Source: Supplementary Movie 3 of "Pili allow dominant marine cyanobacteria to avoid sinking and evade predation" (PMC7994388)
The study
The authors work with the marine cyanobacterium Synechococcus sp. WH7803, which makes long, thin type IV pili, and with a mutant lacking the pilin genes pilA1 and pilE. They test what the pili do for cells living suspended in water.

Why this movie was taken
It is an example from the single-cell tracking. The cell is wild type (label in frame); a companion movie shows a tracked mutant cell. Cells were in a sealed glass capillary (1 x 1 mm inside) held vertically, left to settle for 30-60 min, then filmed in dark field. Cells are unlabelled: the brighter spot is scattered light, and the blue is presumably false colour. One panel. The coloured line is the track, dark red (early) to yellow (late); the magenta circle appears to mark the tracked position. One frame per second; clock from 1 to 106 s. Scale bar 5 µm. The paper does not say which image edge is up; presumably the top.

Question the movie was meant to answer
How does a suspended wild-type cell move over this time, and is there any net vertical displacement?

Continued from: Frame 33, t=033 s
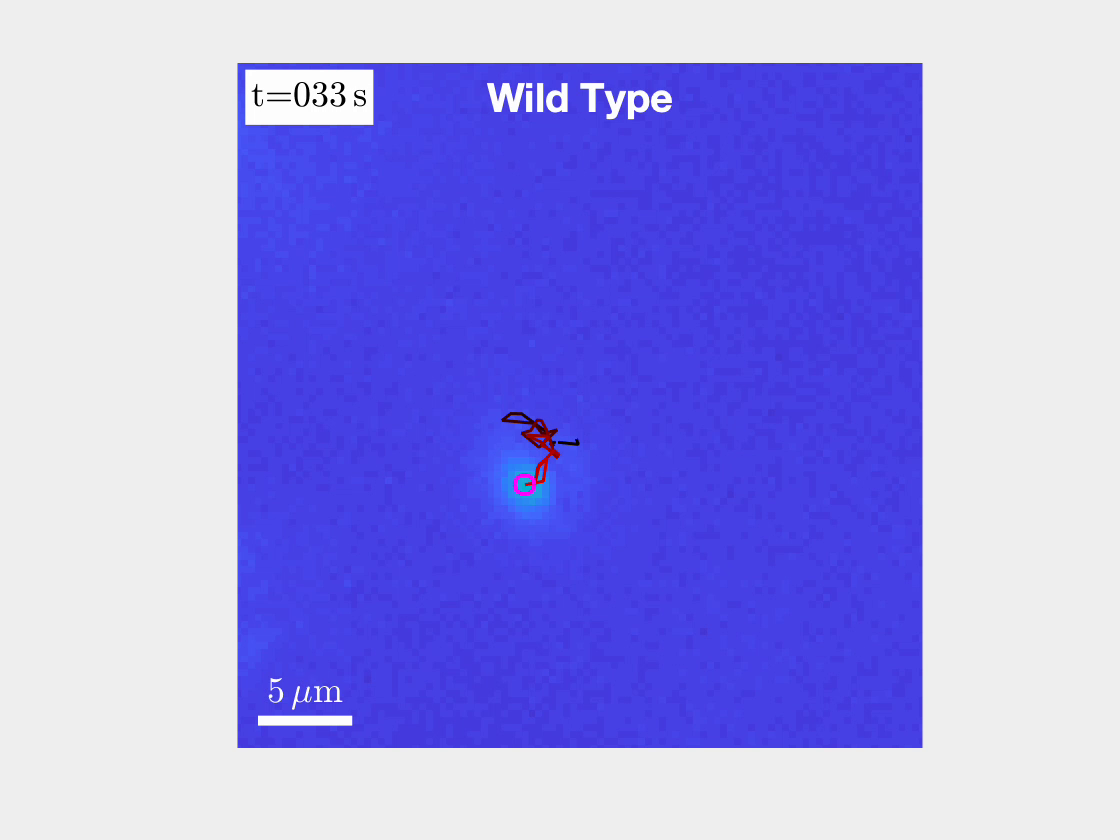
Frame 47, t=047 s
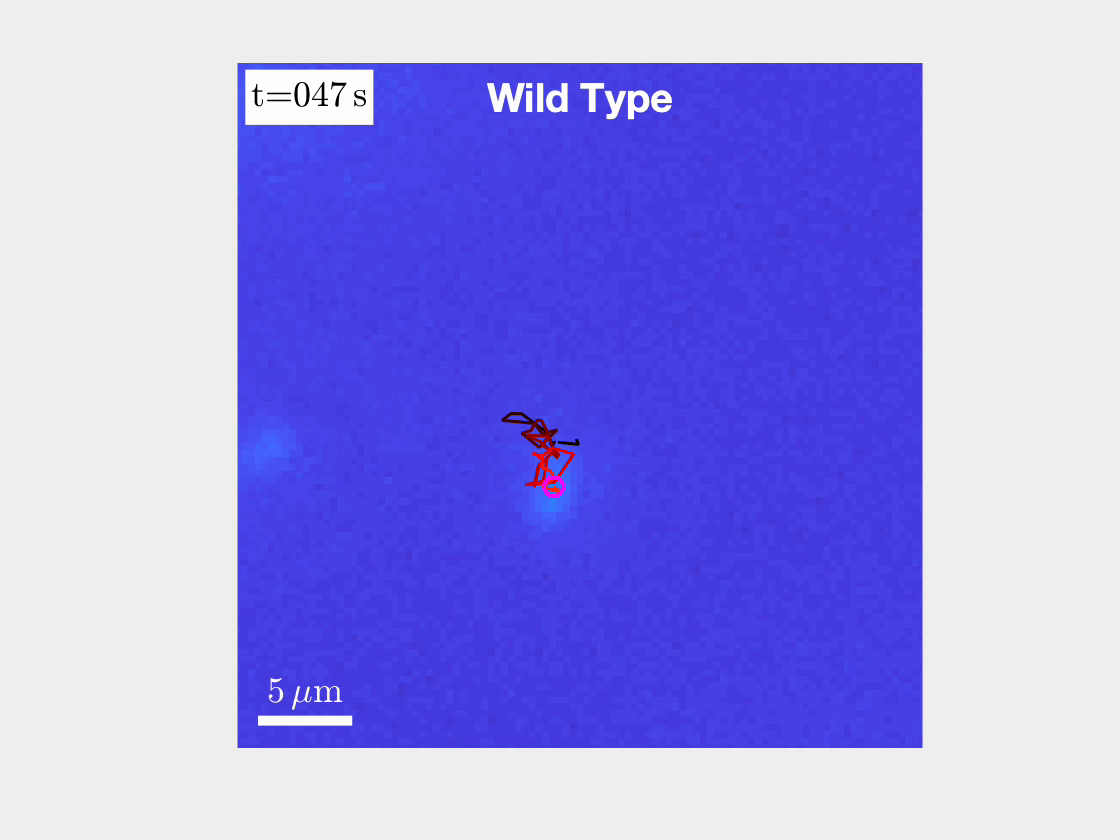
The cell makes a detour and ends almost level with where it began this interval, so 14 s yields little net settling. It jumps about 2.6 µm sideways and 1.6 µm toward the presumed top by 35 s, swings back by 38 s, then descends about 1.7 µm by 45 s. It is now roughly 2.5 µm below its start. Its light is stretched nearly vertically, brighter at the lower end, as an elongated cell or pair tilted through the focal plane might appear.

A second scatterer, probably another cell at a different focus, climbs about 5 µm between 40 and 47 s while the tracked cell falls, which argues against one shared vertical current.

Over 46 s the cell has stayed within about 4 µm along each axis, whereas a bare 1 µm sphere would typically range over some 10 µm. Its steps still suggest diffusion at about half the bare-sphere value, which accounts for part of this narrow range. Pilus drag could cause it, but so could larger cell size or chance.

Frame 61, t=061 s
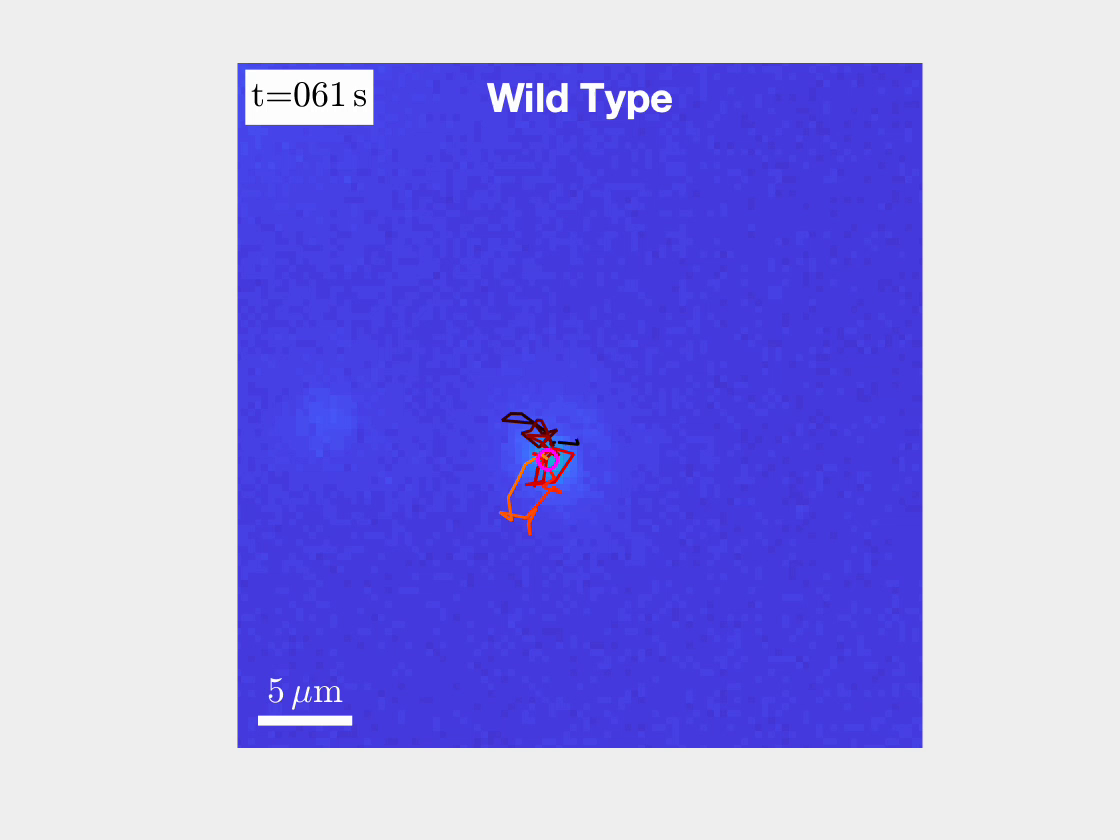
The cell makes its deepest drop so far and then climbs out of it, which fits thermal collisions but not steady settling. It falls about 2.6 µm by 49 s, and its whole patch of light moves with it. It then rises about 4 µm, fastest from 56 to 59 s. Both moves are large but possible for a diffusing body. At 61 s it lies only about 1 µm below its start, where I would expect nearly 2 µm of sinking; thermal scatter of several micrometres hides the difference.

The neighbouring scatterer also ends about 1.5 µm higher, so a weak upward flow is possible. However, the two move oppositely from 49 to 52 s and again from 56 to 59 s, so most of their motion looks independent. They come within about 10 µm at 53 s without visible interaction.

The track now spans about 6.5 µm vertically, but still only about 4 µm sideways. Slowed diffusion thus remains plausible, with pilus drag one candidate. The cell's spread, dimmer light suggests it has left focus.

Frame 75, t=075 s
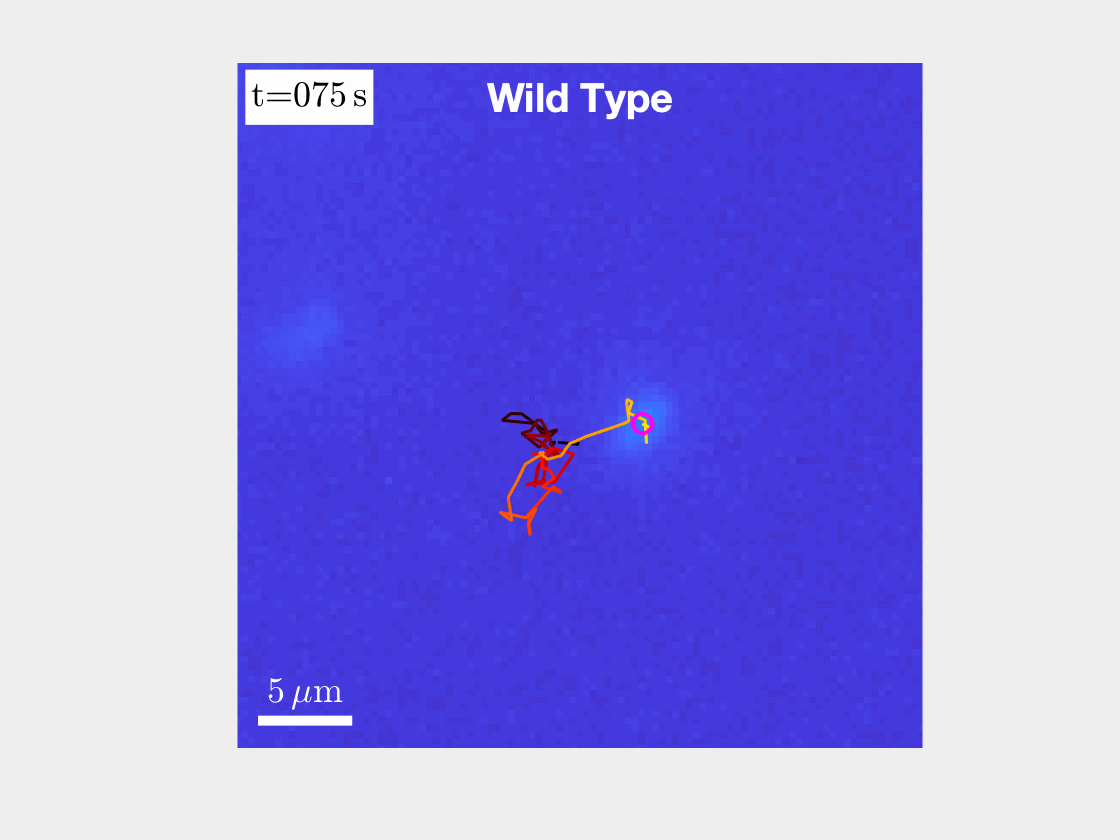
The cell breaks out of the region it had explored, then resumes aimless jitter, so this still looks like diffusion, perhaps with some slow flow added. From 61 to 66 s it runs about 4.4 µm sideways and 2 µm toward the presumed top, including a jump of about 2 µm in the single second to 65 s. Its scattered light makes the same run, so this is a real and unusually large excursion. It then wanders within about 2 µm.

At 75 s the cell lies about 0.8 µm above its start, against roughly 2 µm of expected sinking; thermal scatter of several micrometres covers the difference.

The neighbour moves the opposite way sideways during the run, which argues against a shared sideways current. It has climbed nearly 12 µm since 40 s, while the tracked cell has risen only about 2 µm over the same time, so a common upward current explains little of either path.

The sideways span has nearly doubled to about 8 µm, but mostly through one run. The second-to-second steps still suggest diffusion at about half the bare-sphere value.

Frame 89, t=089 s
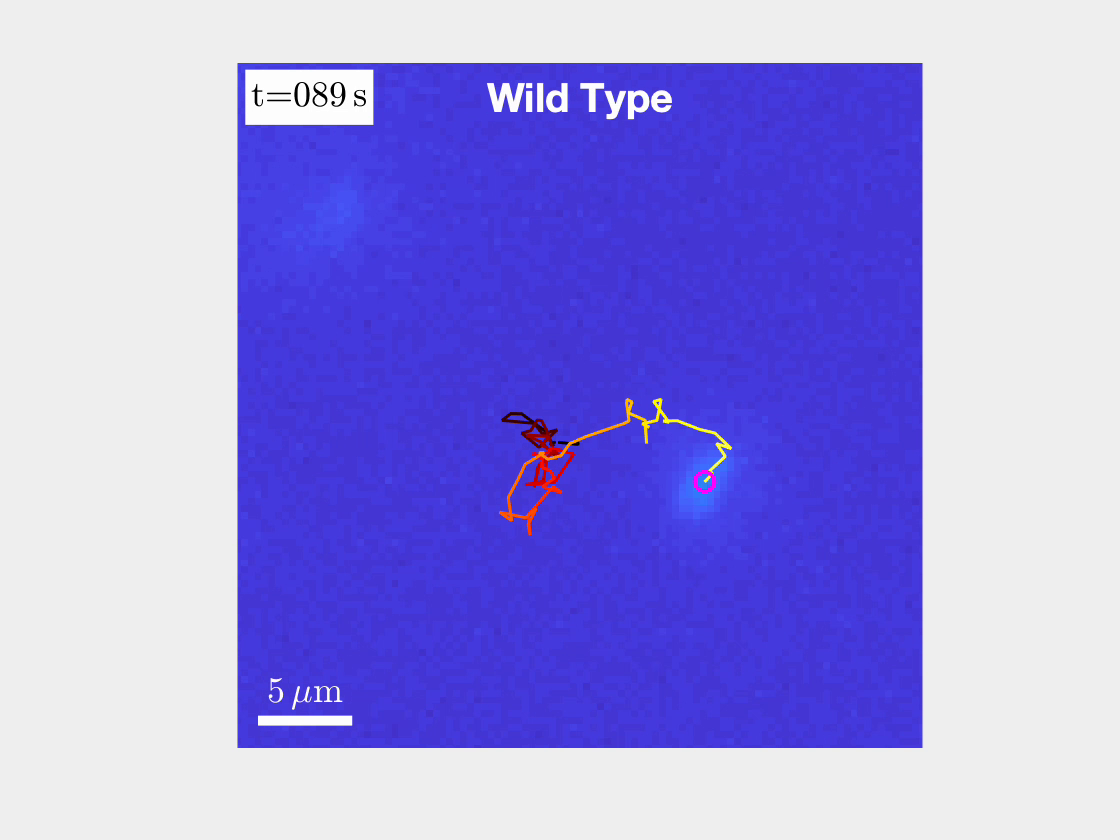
The cell climbs and then falls, still the mark of thermal collisions rather than weight setting its path. It rises about 1.2 µm by 77 s, then descends about 4.4 µm by 89 s, while running about 3.6 µm sideways from 80 to 84 s and turning partly back. My sinking estimate allows only about 0.4 µm in those 12 s, whereas a bare 1 µm sphere would typically diffuse some 3 µm vertically.

The cell now sits about 2.3 µm below its start, close to the sinking I would expect. Its level has kept crossing the start and thermal scatter is more than twice as large, so this match is probably chance.

The neighbour climbs about 6 µm meanwhile, so no shared vertical current carries both. Its rise of some 18 µm since 40 s may reflect local flow, buoyancy or its own motility.

The tracked cell's sideways span reaches about 12 µm while its vertical span stays near 7 µm. Averaged over both axes this fits diffusion at about half the bare-sphere rate, as its individual steps also suggest.

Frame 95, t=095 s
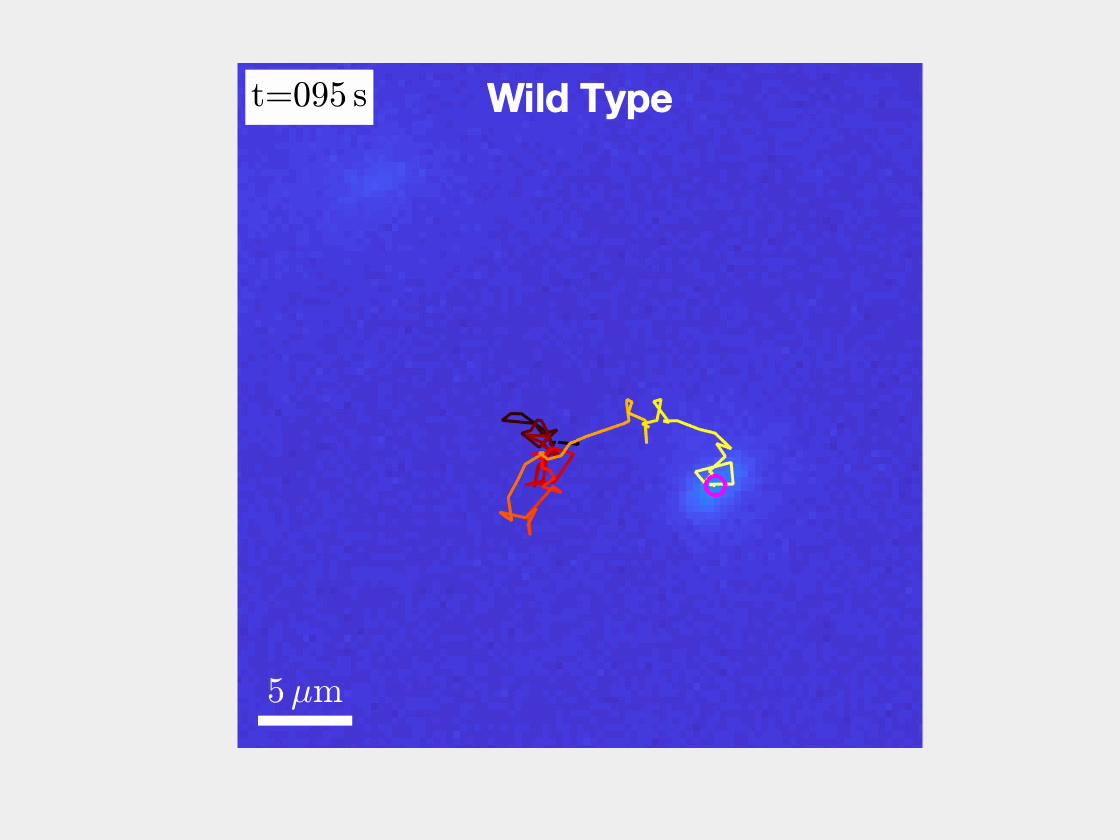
The cell loops back almost to where it was, as expected of thermal diffusion with no persistent pull. It barely moves at first, then runs about 1.9 µm sideways from 91 to 92 s, drops about 1.2 µm in the next second and returns about 1.3 µm sideways by 94 s. These are ordinary steps for a bare 1 µm sphere.

The net descent is only about 0.2 µm over 6 s. That matches my sinking estimate, but thermal scatter of over 2 µm makes the match uninformative. The cell lies about 2.4 µm below its start.

Its scattered light becomes compact and much brighter at 91–92 s, then spreads and dims, without a matching background change. The cell probably crossed the focal plane, diffusing in depth as well, though turning end-on could contribute.

The neighbour rises another 1.5 µm or so while this cell ends slightly lower, again showing no shared vertical flow.

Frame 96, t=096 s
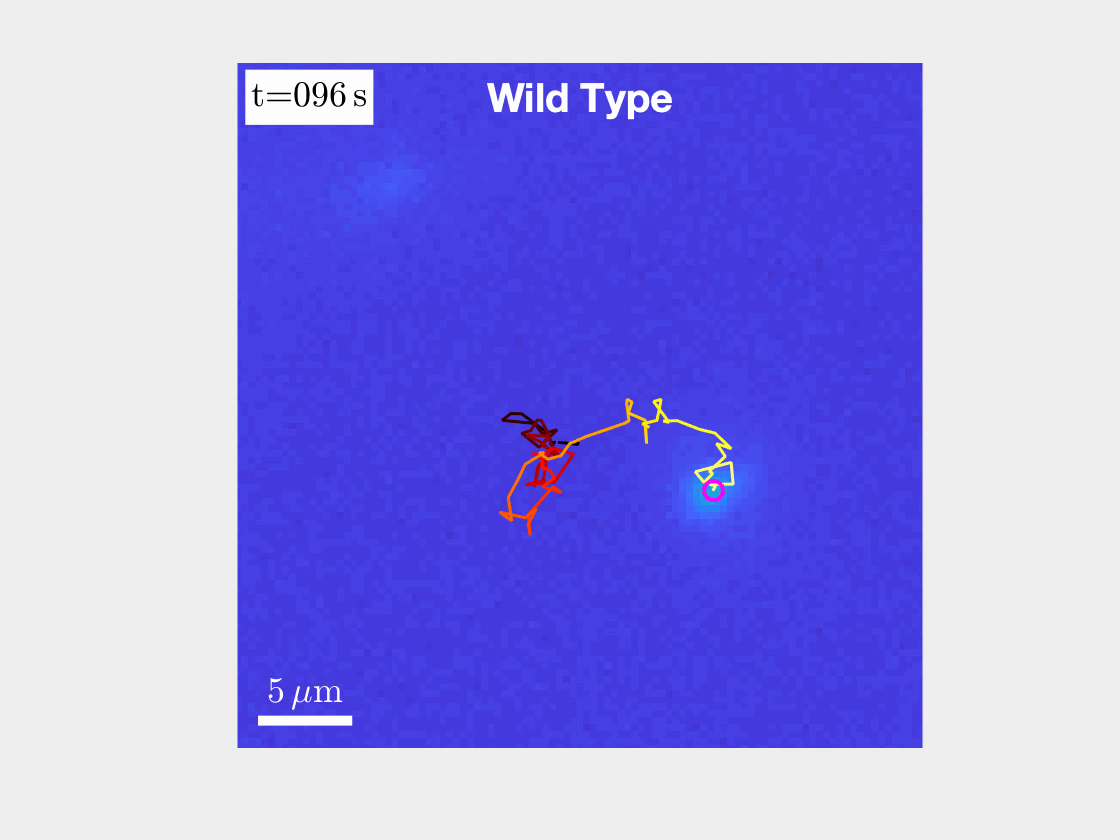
The cell barely moves this second, a small thermal step that still says nothing about settling. It slips about 0.3 µm toward the presumed bottom and hardly at all sideways, roughly ten times the sinking I estimated for one second yet well under the usual step of a bare 1 µm sphere. Its whole patch of light moves down by a similar amount, so the step is probably real, though close to the limit of what can be measured. The cell lies about 2.7 µm below its start, again close to my sinking estimate but far inside the thermal scatter.

Its scattered light gathers from a long diagonal into a rounder, brighter spot, by more than the slight rise in background. The cell has probably drifted back toward focus or turned partly end-on.

The neighbour shifts about 0.6 µm sideways without climbing further, so its long rise is not perfectly steady.

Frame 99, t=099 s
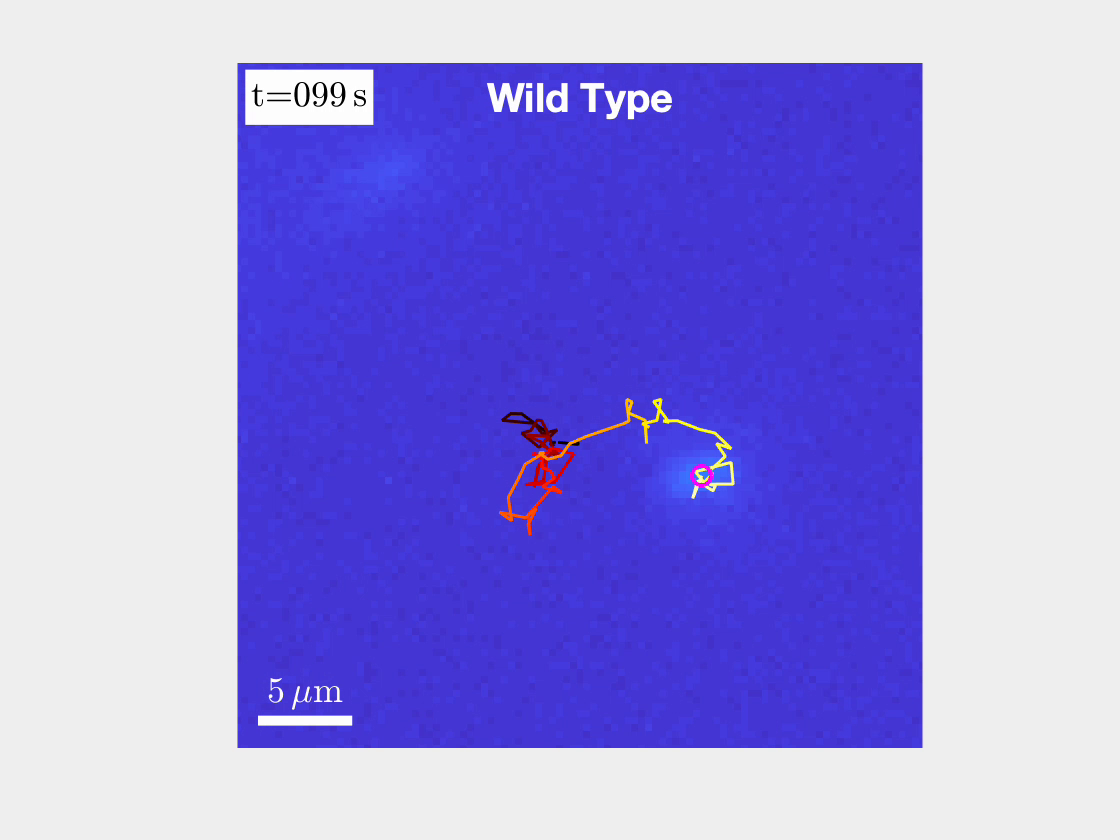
The cell zigzags, with each vertical move undone by the next, as expected if independent molecular collisions far outweigh its weight over a second. It goes about 0.9 µm sideways, back toward its start, while rising 0.5 µm; it then falls about 1 µm, and finally climbs about 1.2 µm. The scattered light follows both the fall and the rebound, so the motion belongs to the cell. Steps of 1–1.3 µm are ordinary for diffusion and, taken singly, cannot show whether pili slow the cell.

The cell ends about 0.8 µm higher than at 96 s and roughly 2 µm below its start, so the near match to my sinking estimate has already gone.

Its light becomes dimmer and broader, by more than the fall in background. It has probably diffused out of focus again, or turned side-on. The neighbour stays nearly level during the tracked cell's fall, then rises perhaps 0.5 µm alongside its final climb; one shared step cannot establish a current.

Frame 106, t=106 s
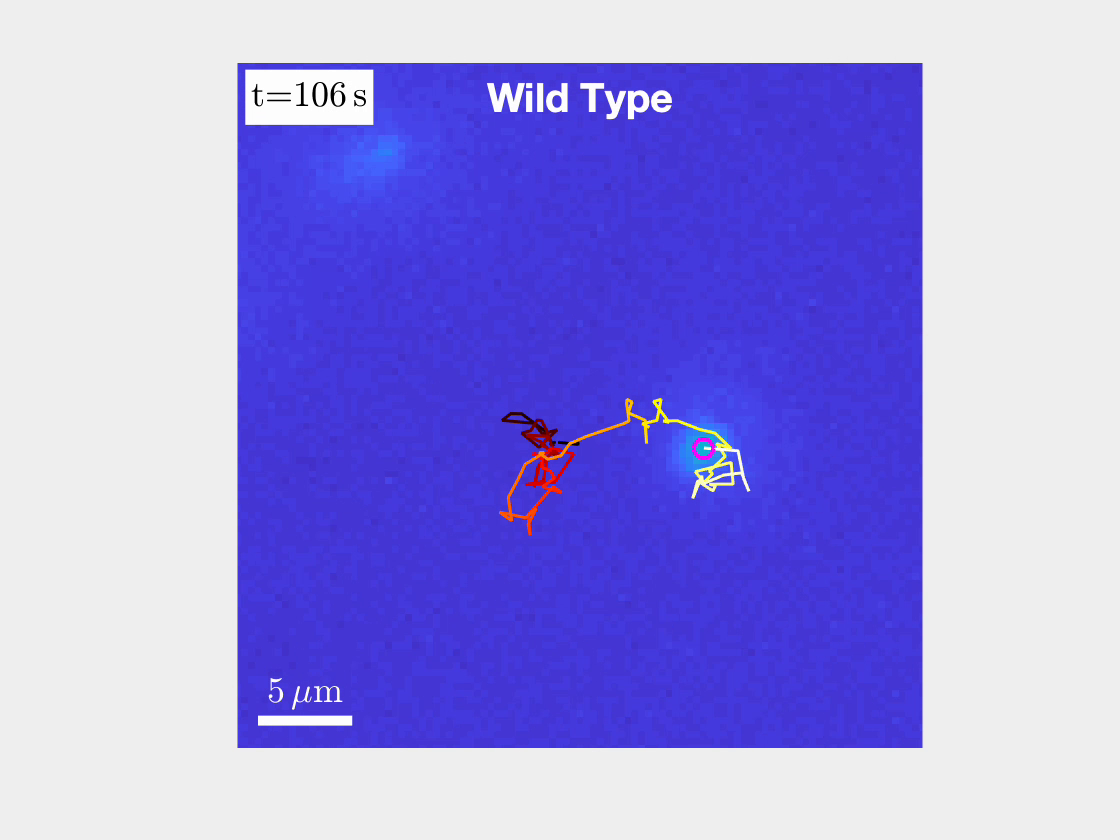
The cell ends almost level with where it began, so this track shows no clear net settling, and its last steps are as erratic as its first. It drifts about 2.5 µm further from its start sideways and 0.8 µm lower by 103 s, climbs about 2.2 µm by 105 s, then jumps nearly 2 µm back sideways. The scattered light follows these moves, so they are real motion, within the thermal range.

After 105 s the cell lies only about 0.5 µm below its start, but about 6.7 µm to the side. My estimate for a lone 1 µm cell, about 3 µm of sinking, would be lost in thermal scatter of about 7 µm at this cell's own rate of diffusion. The mutant lacking pili in the companion track is a stronger test: it fell about 27 µm in the same time. Sinking at that pace would have stood out here, and it does not occur.

The neighbour falls nearly 2 µm by 101 s, then recovers. Both rise from 103 to 105 s, so a brief shared flow is possible, but their other moves mostly differ.

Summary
A suspended Synechococcus cell is pulled down by its slight excess weight, slowed by drag from its body and any pili, and jostled by water molecules. Over seconds the jostling dominates. The wild-type cell doubled back within about 4 µm sideways until 61 s, with its deepest drop at 49 s (about 5 µm below its start) followed by a climb of about 4 µm. From 61 to 66 s it ran about 4.4 µm sideways. It crossed above its starting level, fell about 4.4 µm between 77 and 89 s, and zigzagged until 106 s. It ended about 6.7 µm to the side and 0.5 µm below its start. The track spans about 13 µm sideways and 7 µm vertically. Its steps fit plain diffusion at about 0.24 µm²/s, roughly half the rate of a bare 1 µm sphere, without swimming or pilus pulling; weak currents remain possible. Pili were never resolved, so their contribution is inferred.

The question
The movie shows how this cell moved: an erratic walk with frequent reversals, seen in the tracks at 20, 33, 89 and 106 s. Comparing 1 s with 106 s, net vertical displacement is only about 0.5 µm downward, smaller than many single-second steps. Its mean vertical drift, 0.00 ± 0.06 µm/s, cannot be told from zero, nor from the few hundredths of a micrometre per second I estimate for a lone 1 µm cell. It can be told from the pilus-less mutant. The companion mutant cell fell about 27 µm in 105 s, and in the wider-field movies mutant cells drift toward the presumed bottom at about 0.25 µm/s, while wild-type cells show almost no mean drift (about 0.03 µm/s the other way). So this cell did not sink as the mutant does. The mutant's downward drift also supports the presumed "up". One recording per strain cannot exclude a difference in flow between capillaries.

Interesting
First, how pili would hold cells up is less clear than that the strains differ. A recent review attributes suspension to pilus drag (PMC12288463). Yet extra drag on a single cell should slow its diffusion by the same factor as its sinking, and wild-type cells in the wider-field movie diffuse no more slowly (about 0.23 µm²/s) than mutants (0.19). The mutants' drift also exceeds my estimate for a lone 1 µm cell. Differences in bulk flow, in size or clumping of mutant cells, or mechanical linking of wild-type cells through their pili could contribute. Confidence is moderate for the measurements, low on cause. Tracer beads alongside both strains would separate flow from sinking.

Second, the neighbouring scatterer, probably another cell, climbed about 21 µm between 40 and 106 s, while the tracked cell had no net rise and the two showed no matching steps. That is more than diffusion at the tracked cell's rate should give. Local flow, buoyancy or motility could explain it. Confidence is high that it rose, low on cause.

Third, the cell's scattered light repeatedly swung its long axis, typically by about 20 degrees per second, probably an elongated cell or dividing pair tumbling. Long, stiff pili should slow this rotation strongly, yet the light of the pilus-less mutant swings no faster. Confidence is moderate for tumbling, low for any pilus effect, because defocus also reshapes the light. Faster, sharper imaging of both strains could measure rotational diffusion.

